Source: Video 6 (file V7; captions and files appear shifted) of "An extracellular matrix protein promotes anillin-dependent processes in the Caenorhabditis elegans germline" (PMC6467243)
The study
The authors image the germline of living, anaesthetised young adult C. elegans hermaphrodites and test whether the extracellular matrix protein Hemicentin (HIM-4) affects germ cell membranes, cytokinesis and the behaviour of cortical proteins.

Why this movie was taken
It is one of a set of FRAP (fluorescence recovery after photobleaching) experiments on tagged proteins at the rachis, the shared central region of the gonad. The frames are labelled NMY-2::GFP (non-muscle myosin II). The file's listed caption names GFP::ANI-2 with him-4(RNAi), which conflicts with the label; this is probably the NMY-2::GFP germline without HIM-4 depletion, but the treatment is not certain. Left: GFP fluorescence, bright on dark. Right: the same image with inverted greys. Single plane, spinning disk confocal; a chosen region is bleached with a laser after a few frames. The printed clock runs from 0 to 306 s over 103 frames, about 3 s apart. The gonad zone is uncertain (text: mitotic; figure legend: pachytene). No scale bar is visible.

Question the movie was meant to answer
How does the NMY-2::GFP signal in the bleached region behave over time after photobleaching?

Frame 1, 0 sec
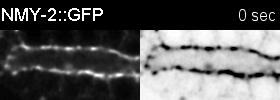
The *C. elegans* germline is a syncytium: germ cells line the gonad tube, and each opens through a ring-like bridge into a shared core of cytoplasm, the rachis. In other work, non-muscle myosin II (NMY-2), with actin and anillins such as ANI-2, lines the rachis surface and the rims of these openings. There its contractility holds the bridges open at a stable size and keeps the tissue under tension, while the rachis carries material toward growing oocytes.

Here the rachis is cut lengthwise, and NMY-2::GFP marks its two facing walls, which curve toward each other at one end, where the rachis either ends or leaves the focal plane. Myosin is concentrated in dense patches separated by weaker stretches; the patches are probably bridge rims and the cortex between them, and some gaps probably openings, though one plane cannot prove this. Lateral membranes between germ cells carry only faint myosin, so the motor is strongly polarised to the rachis side. The rachis interior has a weak haze above the surrounding cell bodies, consistent with a diffusible pool that could supply exchange.

No bleached gap is evident, so this is the pre-bleach baseline. Bleaching will test whether cortical myosin is replaced, from the cytoplasm or along the cortex, or stays put.

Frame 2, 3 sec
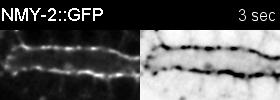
The rachis cortex holds steady over these three seconds: the same NMY-2 patches and the same weak stretches sit in the same places along both walls, and the tube keeps its width. No bleached gap has appeared, so this is a second baseline point. Myosin here is not visibly flowing or pulsing on this timescale, as expected if contractile tension is balanced around the bridges. That matters for what follows, because a stationary pattern lets a later gap be matched to particular patches.

A stable pattern does not mean stable molecules. Individual myosin filaments could be binding and leaving each patch at equal rates without altering its brightness, and only bleaching can separate such turnover from a fixed population. The faint haze in the rachis interior shifts only slightly, no more than noise or small movements of cytoplasm would produce.

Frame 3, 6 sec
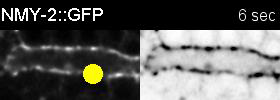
The laser has now bleached NMY-2::GFP along one stretch of rachis wall, the part that held two of its densest patches; the disc marks the target. Myosin itself is presumably still there and working, because bleaching destroys the GFP signal rather than the motor. The inverted view, free of the disc, supports this: a thin, faint line still traces the wall across the gap, with roughly 40% of its signal in one half and 20% in the half nearer a faint lateral membrane. The flanking patches have not sprung apart, as they might if the laser had cut a cortex under tension.

The facing wall keeps its patches, only about 2% dimmer. The rachis haze just beside the gap dims too, to about the level found elsewhere in the rachis, while haze beside unbleached wall hardly changes. Part of that local haze was probably glow from myosin above and below the plane, which the laser also bleached; soluble myosin may already have mixed back in. The residual line could be unbleached myosin, out-of-focus signal or very early exchange; this frame is therefore the starting point for recovery.

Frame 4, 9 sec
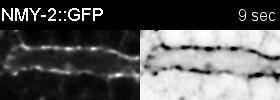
Bleached myosin on the rachis wall has not been visibly replaced in the first three seconds. With the target disc gone, the wall still shows as a faint NMY-2::GFP line, bowed slightly into the rachis, but it is about as weak as the inverted view showed at 6 s, and neither lost patch has re-formed. The gap is darkest just before the next bright patch, where a faint lateral membrane between germ cells meets the rachis.

That patch keeps a sharp edge and its position, so myosin is not visibly sliding in along the cortex, and the wall is not recoiling. The rachis haze beside the gap is even, so fluorescent soluble myosin is probably within reach. If so, slow binding and release at the cortex, rather than supply, would limit recovery. Three seconds is too short to tell slow turnover from an immobile population, and the residual line may simply be myosin that escaped bleaching.

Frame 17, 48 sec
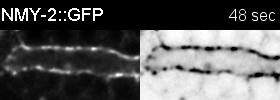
Myosin on the bleached wall is being replaced very slowly: 42 s after bleaching, neither lost NMY-2::GFP patch has returned. In the half of the gap farther from the faint lateral membrane, the wall trace is slightly stronger and more beaded, a return of about 6% of the signal lost there, small but beyond frame-to-frame flicker. The half next to that membrane stays almost empty.

The flanking patches keep their positions, so no cortical flow is carrying myosin into the gap. The early gain more likely comes from rachis myosin binding in place, though short-range spread from the nearer patch is possible. With fluorescent haze still present beside the gap, slow exchange at the cortex seems a better explanation than lack of supply. Other work on the rachis found slower turnover and a larger immobile pool for NMY-2 than in the embryo cortex: about half exchanged, with a half-time near 100 s (PMC6224597). Rachis myosin may thus be held more stably, perhaps in long-lived actin and anillin assemblies. The main patches and rachis width are unchanged, so the structure persists without visible remodelling.

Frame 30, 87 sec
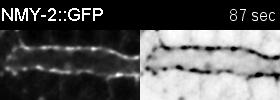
Rachis myosin is returning slowly to one half of the gap 81 s after bleaching. In the half farther from the faint lateral membrane, the NMY-2::GFP trace has strengthened since 48 s and about 13% of its lost signal is back. The half beside the membrane is still almost empty. The trace therefore includes new myosin as well as any that escaped the laser.

If this myosin all exchanged within tens of seconds, the gap should have refilled substantially by now. The unbleached facing wall and the patch flanking the recovering half hold their brightness, so general brightening cannot explain the gain and general fading is not hiding a larger one. Most of the bleached myosin is probably still bound, either immobile or turning over across minutes.

The patch beside the lateral membrane now tapers toward that membrane rather than along the bleached wall and is slightly weaker, so it is not visibly spreading into the gap. The rachis keeps its width, as expected if stably bound myosin maintains steady tension, though FRAP does not measure force.

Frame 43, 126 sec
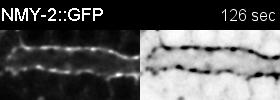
Rachis myosin continues to return unevenly two minutes after the pulse. In the half of the gap farther from the faint lateral membrane, about 23% of the lost NMY-2::GFP is back, concentrated in beads near positions the dense patches held before bleaching. A small new bead has also appeared near the middle of the gap, while the wall right beside the membrane gains nothing. Beads rising in place, rather than an edge advancing from the neighbouring patch, favour binding from the rachis cytoplasm at surviving sites.

Just outside the gap, on the side away from that membrane, one elongated myosin patch has started to resolve into two beads as the link between them weakens. Bound myosin may be locally clustering or being lost there, but a slight focus change could produce the same appearance. Neither bead has moved into the gap.

The facing wall keeps its dense patches in place while some weak links between them fill in a little. The cortex therefore holds its overall pattern while exchanging myosin only slowly.

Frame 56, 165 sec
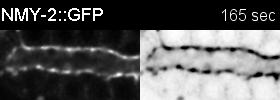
Rachis myosin keeps returning slowly about 160 s after bleaching. In the half of the gap farther from the lateral membrane, about 30% of the lost NMY-2::GFP is back, up from 23% at 126 s, and the bead near the middle of the gap is also stronger. The stretch right beside the membrane remains nearly empty, and the bordering patch has not spread inward.

Outside the gap, the elongated patch on the same wall has now split clearly into two beads as its link faded further. On the unbleached facing wall, one weak link between two dense patches has filled in and the neighbouring bead has become less rounded. Myosin may be slowly redistributing between assemblies, but a small focus drift also fits: the lateral membrane by the gap has faded, other faint membranes between germ cells have become easier to see, and the rachis is about 3% narrower than at the start.

Drift alone is unlikely to explain the gain in the gap, because total myosin signal on the facing wall has changed by only a few percent. The cortex therefore exchanges some myosin and keeps most of it bound for minutes.

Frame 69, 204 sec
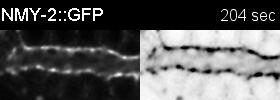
Rachis myosin is still returning nearly 200 s after the pulse, at about the same slow pace. The half of the gap farther from the lateral membrane has regained about 37% of its lost NMY-2::GFP, up from about 30% at 165 s, mostly in its two beads. The stretch beside the membrane still carries very little, about 4% of what it lost.

The patches on either side of the gap keep their positions, with no myosin visibly spreading inward from them, although the one beside the membrane has lost about a fifth of its brightness since just after the pulse. On the facing wall, the dense patches stay in place and one of them dims while the links change little. The two walls have drawn slightly closer, by about 5% overall, and the rachis haze is a little brighter. The imaged plane has probably shifted toward the rachis surface, although slight narrowing of the tube is possible.

The steady gain argues against a wholly immobile cortex. A slowly exchanging pool beside a longer-lived one fits, but the recovery has not levelled off, so their sizes cannot be told apart.

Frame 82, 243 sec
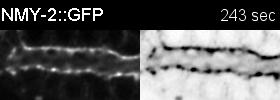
Rachis myosin continues its slow return nearly four minutes after the pulse. In the half of the gap farther from the lateral membrane, about 44% of the lost NMY-2::GFP is back and its two beads stand out clearly. Beside the membrane only about 6% has returned. Across the whole gap just under a third is back, so most of the bleached myosin is still held there, perhaps in filaments cross-linked to actin and anillin.

The contrast within one gap suggests that binding sites differ along the wall. The depleted stretch may hold more stable myosin, have lost sites to laser damage, or partly be an opening with little cortex in this plane.

The rachis has narrowed by about 8% since the start, most of it in the last two minutes, as both walls move inward and faint oblique lines begin to cross the interior. A plane sliding toward the rachis surface would produce all of these, so the later part of the gain is less certain than the earlier part. On the facing wall, the dense patches keep their places while some thin links fill in slightly.

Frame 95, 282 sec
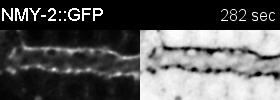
Rachis myosin has recovered about half of the lost NMY-2::GFP in the half of the gap farther from the lateral membrane, 276 s after the pulse. Beside the membrane the signal has risen to about 14% of what was lost, but this rise comes as haze and oblique lines brighten around it, so cell surface entering the plane may account for part of it. The flanking patches have not advanced.

The facing wall keeps its dense patches, including one that projects into the rachis. Two rounded zones beside that wall exclude the cytoplasmic haze and stay in place. They may be bulky organelles, or folds of germ cell surface crossing the plane; either would mean that not all rachis contents mix freely near the wall.

The patch beside the lateral membrane keeps weakening, and the walls now lie about 11% closer together than at the start. Drift of the imaged plane toward the rachis surface is more likely than coordinated myosin release or true contraction of the tube, because the interior haze brightens at the same time and the spacing of patches along the walls holds.

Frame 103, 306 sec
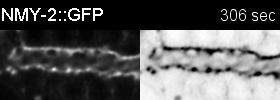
Rachis myosin ends the recording, 300 s after bleaching, partly and unevenly replaced. The half of the gap farther from the lateral membrane holds at about half of its lost NMY-2::GFP, little changed over these 24 s, while the stretch beside the membrane has regained only about a sixth. Across the whole gap about a third is back, so most of the bleached myosin is probably still bound, whether immobile or very slowly exchanging. Laser-damaged binding sites remain possible where recovery is weakest.

The pause in the gain need not be a true plateau, because the imaged plane is probably still drifting: the walls have drawn together further, by about 13% since the start, and oblique lines cross the rachis near the gap. At the curved end, a small myosin cluster separates more clearly into two beads, while some facing-wall patches dim slightly. Local rearrangement or that drift would explain both.

Together, the record fits a cortex in which some myosin exchanges over minutes while much stays in long-lived assemblies, suited to steady rather than pulsatile tension. Whether HIM-4 contributes needs a comparison with depleted germlines.

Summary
The germ cells share a rachis whose wall carries NMY-2 in dense patches, probably bridge rims and the cortex between them. In other work, actomyosin forms a corset under myosin-dependent tension there (PMC6224597). At 0 s both walls carry strong myosin, and the enclosed cytoplasm holds a weak, probably soluble pool. By 6 s the laser has bleached two dense patches on one wall without visible recoil, leaving roughly 40% of the signal in one half of the gap and 20% in the other.

Myosin then returns steadily in the half farther from the faint lateral membrane: about 13% of the lost signal by 87 s, 23% by 126 s, 37% by 204 s and half by 282–306 s, in beads near the former patch positions. A small bead also appears mid-gap. The stretch right beside the membrane gains almost nothing until about 200 s. Unbleached patches rearrange gradually, and the walls draw about 13% closer together, mostly after 165 s, probably as the imaged plane drifts toward the rachis surface. Rachis myosin therefore exchanges slowly and unevenly, with much of it retained for minutes.

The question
After bleaching, NMY-2::GFP recovers slowly, incompletely and unevenly. About a third of the lost signal across the gap is back by 306 s, about half in the far half and a sixth beside the lateral membrane. The continuous dense patches seen at 0 s never re-form.

The facing wall's total signal stays within a few percent, so the gain before about 165 s is not general brightening. The rise is almost straight until about 280 s, and drift affects the end, so no half-time or immobile fraction can be fixed. Other work on rachis NMY-2 found about half mobile, with a half-time near 100 s (PMC6224597), broadly compatible with this partial return. The companion file V6 carries the GFP::ANI-2; him-4(RNAi) label and V6's listed caption names NMY-2::GFP, so the two captions appear swapped and this is very probably the undepleted germline. The labelled NMY-2::GFP; him-4(RNAi) movie recovers about 43% of its lost signal; one germline each shows no reliable effect of HIM-4.

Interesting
1. Recovery differs within the gap. Beads rise in place near former dense spots rather than as an advancing edge, which favours binding from the cytoplasm, while the stretch beside the membrane may be partly an opening, hold more stable myosin or be damaged. High confidence in the pattern, low in its cause. Test: bleach mapped rims and the cortex between them, with a membrane marker.

2. The walls change differently. Outside the gap, one elongated patch on the bleached wall splits into two beads by 165 s, and the patch beside the lateral membrane loses about a third of its signal by 306 s. The facing wall becomes more even along its length. This could be local clustering or drift through the focal plane. Confident in the changes, low to moderate in their cause. Test: image volumes of unbleached controls.

3. Rounded zones that exclude the haze become clearer along the facing wall from 126 to 306 s, and oblique lines cross the rachis near the gap from about 243 s as the walls converge. Organelles, or cell surface entering the plane, could explain them; true narrowing of the tube is less likely but not excluded. Fairly confident they appear, unsure what they are. Test: membrane and organelle markers in volumes.

